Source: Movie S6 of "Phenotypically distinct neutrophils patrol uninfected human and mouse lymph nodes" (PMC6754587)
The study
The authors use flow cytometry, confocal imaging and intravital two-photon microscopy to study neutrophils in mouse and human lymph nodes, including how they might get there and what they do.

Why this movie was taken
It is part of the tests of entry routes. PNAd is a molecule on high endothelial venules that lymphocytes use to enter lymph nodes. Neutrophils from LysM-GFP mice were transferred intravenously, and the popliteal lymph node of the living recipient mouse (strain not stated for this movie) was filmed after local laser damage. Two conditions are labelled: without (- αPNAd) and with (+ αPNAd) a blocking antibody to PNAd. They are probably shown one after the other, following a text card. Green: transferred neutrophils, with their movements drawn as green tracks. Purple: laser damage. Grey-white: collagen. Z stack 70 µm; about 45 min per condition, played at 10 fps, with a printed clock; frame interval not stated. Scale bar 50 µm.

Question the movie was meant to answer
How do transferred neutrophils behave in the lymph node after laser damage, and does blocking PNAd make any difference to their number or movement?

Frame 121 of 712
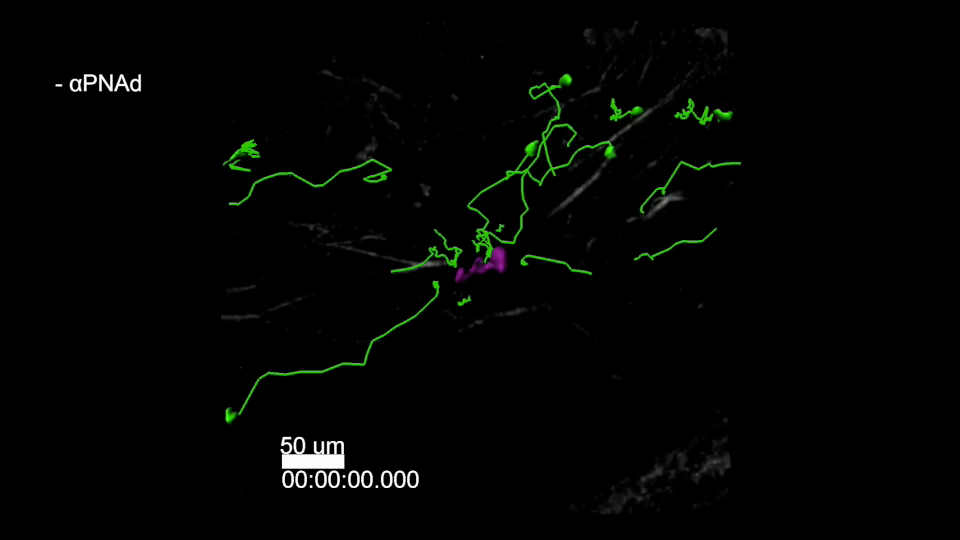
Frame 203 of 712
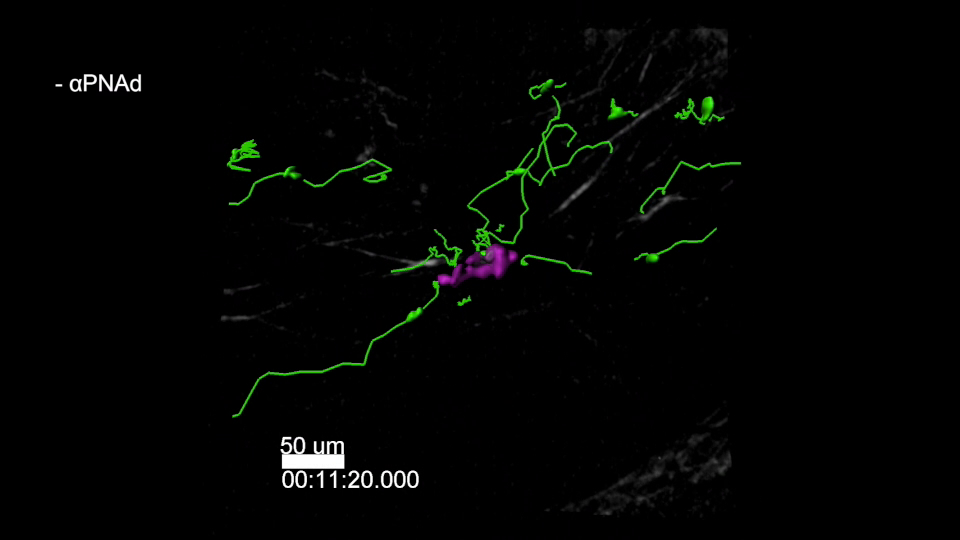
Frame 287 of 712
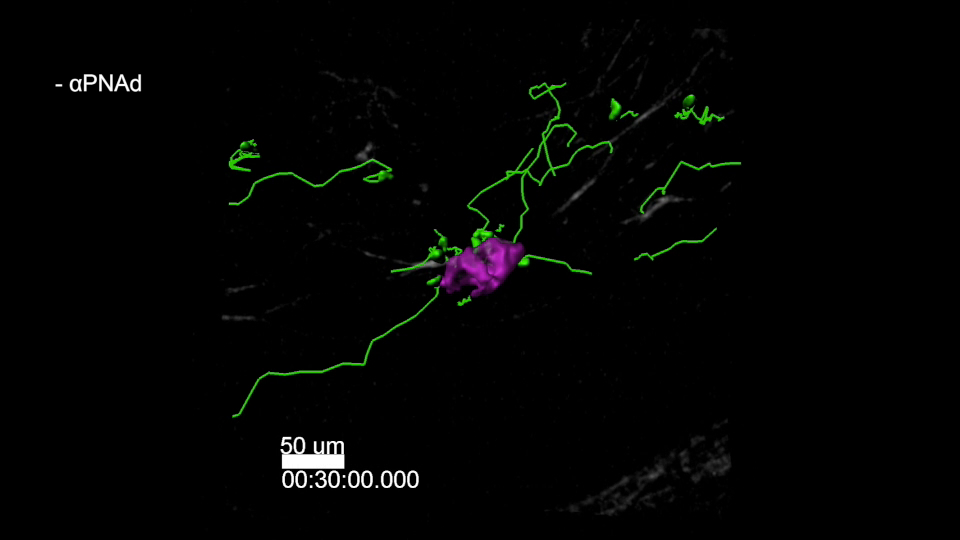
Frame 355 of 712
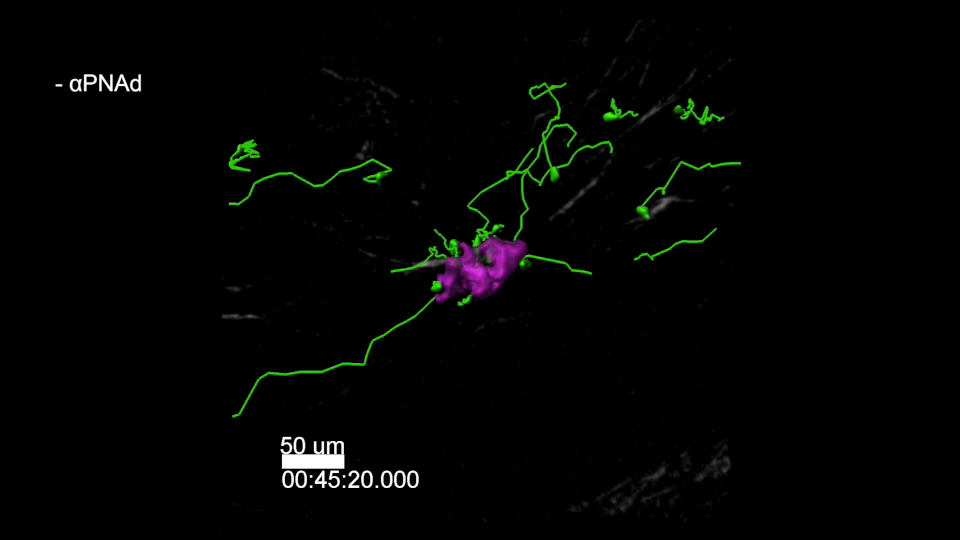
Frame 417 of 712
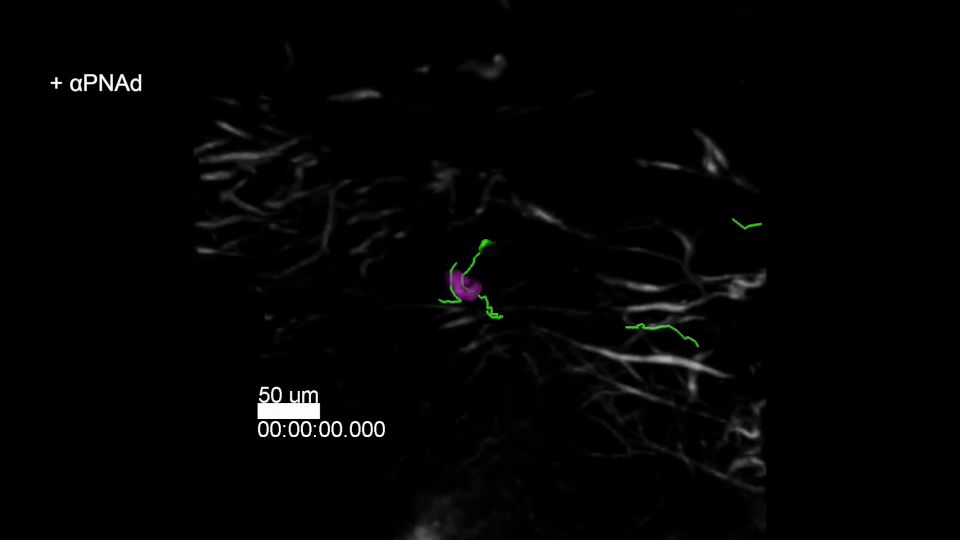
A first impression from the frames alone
The unblocked lesion keeps expanding after injury, while the PNAd-blocked lesion does not. Seen: the two damage signals start with similar projected area. The unblocked one grows about fivefold, from about 40 to 75 µm long, beginning at about five minutes as its first neutrophil arrives and slowing once the swarm settles. The blocked one stays near 28-30 µm. Inference: gathering neutrophils may enlarge the injury, host autofluorescent cells may gather there, or a deeper burn may both spread and attract more cells. The direction of cause is open, and there is one field per condition.

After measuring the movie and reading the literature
One laser burn keeps growing, one does not
In one lymph node the glowing mark left by a laser burn grew about fivefold in 45 minutes, while the mark in one antibody-treated node did not; growth had begun before the first labelled neutrophil touched the burn, so a difference between the two burns is the likelier, but untested, cause.

What cannot be tested comes first: there is one lesion per condition, with no measured dose or depth, no neutrophil depletion, no death dye and no raw intensity. The cause of the difference is therefore open.

What is seen is clear. A minute of intense laser light leaves a mark in the node, and neutrophils crawl to it. Without the PNAd antibody, the mark (1 of 1) goes from about 430 to 2,175 µm2 in 45 minutes at every colour threshold tried. With the antibody, the mark (1 of 1) stays near 390 µm2 except when neutrophils cover it. Starting areas are alike, but one mark is a 53 µm lobed strand and the other a 31 µm compact patch.

Does the swarm spread the damage? The first reader tied the onset to the first arrival. The frames show otherwise: area was already 41% above baseline at 6.2 minutes with that neutrophil 18 µm away, and about 50% above when it was still just clear of the mark; touch is first seen at 8.0 minutes. Growth was fastest when few neutrophils were near and stopped while the cluster remained. The side with almost no neutrophils still gained 118 µm2 at 6-13 minutes, and the less occupied side did nearly all the late growing. In the blocked node, two neutrophils crawled over the mark from about 8 to 21 minutes and it did not enlarge.

Some measurements go the other way. The swarm side gained more at 6-13 minutes (253 vs 118 µm2), and rim near neutrophils converted somewhat more often in two of three periods. Neutrophil area is undercounted where tracks or the lesion hide cells. A partial, delayed or secreted contribution remains possible.

The plainest account is inferred: one burn was more severe, its tissue became fluorescent over tens of minutes, and a display threshold drew this as an expanding outline. Unlabelled host cells, focus change or tracer leak are not excluded; background haze changed differently in the two fields, and thin parts of the outline flicker.

The paper counts neutrophils only. Fig. 3F shows a large and a small lesion without comment, and the nominal laser settings were shared. The nearest paper opened shows a lymph node laser swarm without mention of lesion growth in the passages read; papers closest to the causal idea could not be opened.

The practical point is modest: this example pair differs in lesion size and growth as well as antibody, so by itself it cannot separate entry from attraction. The 5-9 movies per condition behind Fig. 3E may do so, but lesion size is not reported for them.

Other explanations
1. Gathering neutrophils enlarge the injury (about 12%). For: only the swarmed lesion grew; the swarm side gained more at 6-13 min (253 vs 118 µm2) and slightly more at 13-30 min (345 vs 324); rim near bodies converted more often early (0.51 vs 0.41, then 0.35 vs 0.26; later 0.27 vs 0.31). Against: about 50% growth before first touch; rate and late-side mismatches above; in the blocked node two neutrophils crawled on the lesion from about 8 to 21 min with body area within 12 µm of roughly 50-100 µm2 for most of that time, like the later unblocked swarm, and it did not grow. A delayed, dose-dependent or secreted effect is not excluded.
2. Unlabelled host cells gather at the lesion (autofluorescent phagocytes, or host neutrophils, as only transferred cells are green), fewer after PNAd block (about 12%). For: lobed, granular edge; the transient arm at 4:00. Against: nearly concentric filling rather than arriving objects. No host label, so untested.
3. Rendering, focus or depth only (about 11%). For: thresholded surface, flickering thin parts, opposite background trends. Against: progressive expansion on all sides; Fig. 3F, in a granular rendering, shows a late lesion of about the same width (73 µm by eye), so its final size is not only a surface effect.
4. Leak of an injected tracer such as Qtracker into the damage channel (about 5%). Listed in the Methods for intravital imaging but not in the S6 legend; the edge is sharp. Untested.

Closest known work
Nearest opened: PMC4401519 (passages). Laser damage in a B cell follicle of a LysM-GFP mouse lymph node, damage shown in pink, neutrophils swarm in within 1 h and partly leave 1.5 h later. Same: tissue, reporter, damage display, swarm. Left as new: the damage mark growing about fivefold in one lesion and not in another, with growth starting before neutrophil touch; its movie was not measured here.
PMC7372224 (opened, passages): zebrafish laser wounds; neutrophils respond to necrotic tissue, and clusters 'further disrupt tissue architecture'. Growth of the wound mark is not measured in the passages read.
PMC8298094 (opened, passages): zebrafish tail-fin injury; pioneer neutrophils release chromatin and debris in swarms; no fluorescent lesion measured.
PMC9038224 (opened, passages): swarming review, citing macrophage cloaking of microlesions.
PMC6474841 (not available; known here from citations only): its title states that macrophages cloak microlesions to prevent neutrophil-driven inflammatory damage, the nearest statement of the causal idea. PMC3879961 and PMC8926156 also not available. These closed papers may contain lesion growth.

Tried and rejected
A first neutrophil measure was discarded: it gave about 220 µm2 of 'neutrophil' before any cell arrived because drawn tracks were counted; its near/far and sector figures are not used, and its positive rate correlation (+0.47) is an artefact of the same kind. The revised measure reads zero before arrival and rises as visible cells arrive, but undercounts bodies hidden by tracks or lesion. A distance column in a check failed for the same reason. A count of blocked-lesion contact time points (61 of 68) was rejected because it flags 0.7-3.3 min, when the frames show no cell touching; contact there rests on the viewed frames. Automatic distances in a check miss the cell when it lies over tracks (6.7, 7.6 min), so those were read by eye. Background tint tracked only a global display change. One search on autofluorescent lesion growth found nothing relevant.

